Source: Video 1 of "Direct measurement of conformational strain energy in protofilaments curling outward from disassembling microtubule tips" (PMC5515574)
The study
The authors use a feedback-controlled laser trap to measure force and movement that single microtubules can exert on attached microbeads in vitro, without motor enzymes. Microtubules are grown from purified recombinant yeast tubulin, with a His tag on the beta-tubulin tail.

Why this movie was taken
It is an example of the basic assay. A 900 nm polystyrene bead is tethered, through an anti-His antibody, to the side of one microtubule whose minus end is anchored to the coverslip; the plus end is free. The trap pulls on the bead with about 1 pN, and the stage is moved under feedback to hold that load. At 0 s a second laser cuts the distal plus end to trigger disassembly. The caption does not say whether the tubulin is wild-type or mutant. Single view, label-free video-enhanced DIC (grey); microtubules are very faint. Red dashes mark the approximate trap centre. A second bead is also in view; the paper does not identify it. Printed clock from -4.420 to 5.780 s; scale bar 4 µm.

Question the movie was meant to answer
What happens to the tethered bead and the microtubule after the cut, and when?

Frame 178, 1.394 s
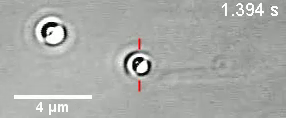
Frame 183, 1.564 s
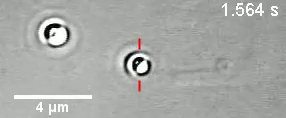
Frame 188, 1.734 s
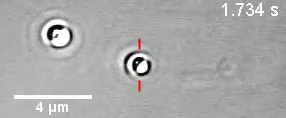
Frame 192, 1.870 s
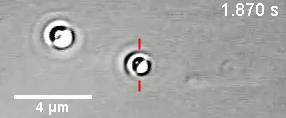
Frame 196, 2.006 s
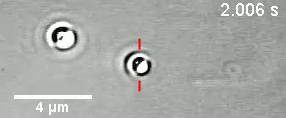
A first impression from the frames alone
The anchored filament keeps shortening after bead release at about 1.4 µm/s, and its tip traces back to the bead. A gap opens between bead and filament from about 1.3 s and widens faster than the stage moves. The tip-to-ring distance falls from about 3 to about 1.85 µm by about 2.2 s. Run backward, the tip lies within about 0.3 µm of the bead at release. This supports peeling passing under the tether. The rate is close to that cited in the notes for wild-type yeast tubulin, although the caption does not name the tubulin. Tip jitter makes the extrapolation approximate.

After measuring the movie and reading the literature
Cut microtubule keeps shrinking after releasing its bead
In this one movie, the microtubule's free end keeps shrinking at about 1.4 micrometres per second after the bead lets go, and traced backward it reaches the bead near the moment the bead was kicked; the authors already report the continued shrinking.

What could not be tested comes first. The movie does not resolve peeling protofilaments or the tether, the tip is hidden by the bead until release, there is no uncut control, and the speed and trace-back come from one event. Video 2 repeats the retreat but is too noisy to confirm the timing.

The assay asks what happens when a shrinking microtubule end reaches a bead tethered to its side. The first reader noted that the filament goes on shortening at about 1.4 µm/s once the bead is free, and that its end traces back to the bead. Both hold in this movie.

I removed repeated frames, tracked the beads and ring and re-registered the movie to the coverslip. The filament end then draws a clear sloping edge. Two tip estimators give 1.39-1.53 µm/s, and correcting for tilt in the image plane gives 1.38. Planted tips were recovered to about 1 px. Stage motion is not the cause, and foreshortening would need about 50 degrees of unseen tilt.

Run backward, the end is level with the bead centre at 0.74-0.81 s. The bead is kicked against the trap at 0.75-0.78 s and lets go at 0.95-0.99 s. The end therefore meets the bead at the kick, about 0.2 s before release. The paper's lever geometry, with the tether up to about 0.18 µm nearer the anchor (my arithmetic), could explain the lag; that is inference.

Two measurements sit awkwardly. The cut arrow is 1.85 µm from the bead, further than constant speed would allow, though the cut's exact place and time are uncertain. In Video 2 the retreat is real (moving edge 8.5 against 3.6 for a static one; 1.9 µm/s, range 1.5-3.3), but its trace-back reaches the bead at 0.98 s (0.75-1.20), after the observed release at 0.85-0.92 s. In Video 3, a different assay, the authors' markers also retreat.

The rate fits wild-type yeast tubulin, about 1.6 µm/s, and not T238V, about 0.23 µm/s, although the caption does not name it.

The Video 1 legend already reports the kick, the detachment and the continued disassembly, and the Results say the bead detaches as the microtubule disassembles past the tether. The 2022 follow-up states the same sequence. The finding is real and already in the source paper; what remains is a single-event number.

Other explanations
1. Apparent shortening from stage motion: excluded by registration to the reference bead, with the ring co-moving. <1%.
2. Swinging or foreshortening: in-plane tilt is only 3-9 degrees and correcting for it leaves 1.38 µm/s; out of plane it would need about 50 degrees of tilt by 2.0 s with no shortening. Tilt out of plane cannot be measured directly in a single view, and low contrast after 2.0 s may partly reflect defocus. About 3% as the main cause.
3. Tether rupture unrelated to the arriving tip: the preceding pulse and the trace-back argue against it, but one event and an unseen tether cannot exclude it. About 3%.
4. Bead halo biasing the early tip: fit from 1.25 s gives the same 1.39 µm/s and arrival 0.74 s (0.62-0.87).
5. Faster shrinkage before the bead than after: the arrow-to-bead distance over 0.75 s would need about 2.5 µm/s. The arrow is an annotation shown from about -1 s, the cutting spot is an ellipse and exposure is <1 s, so the true cut place and time are uncertain. Not excluded, not supported.

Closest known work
PMC5515574 (source, opened): same movie, same statement of pulse, detachment and continued disassembly, and population disassembly speeds. What differs: no tip track or trace-back for this movie in what I read.
PMC9799970 (2022 eLife follow-up; passages opened): pulse as the tip passes the secondary contact point, then "bead detachment after further disassembly released the tether"; yeast tubulin disassembles fourfold faster than bovine. Differs in comparing bovine and yeast tubulin and varying magnesium.
Left as new: only a single-event number for the tip track, which confirms what is published. Grishchuk 2005 was seen only as cited, not opened.

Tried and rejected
Pre-release filament kymograph: bead halos and cut-laser background prevent a speed. First Video 2 tip fit: 8.7 px scatter, capped range; second locked onto the reference bead and returned zero speed, an artefact; replaced by a restricted line search with a static comparison. First arrow search picked up the red dashes; redone. Ring tracking fails after about 2.4 s. My pulse (33-37 nm) is smaller than the 95 nm example in Fig. 1d and the about 65 nm mean at 1 pN but inside the single-event distribution; video-rate x-only tracking may underestimate it, and Fig. 1d is not stated to be Video 1. Searches found no closer paper.

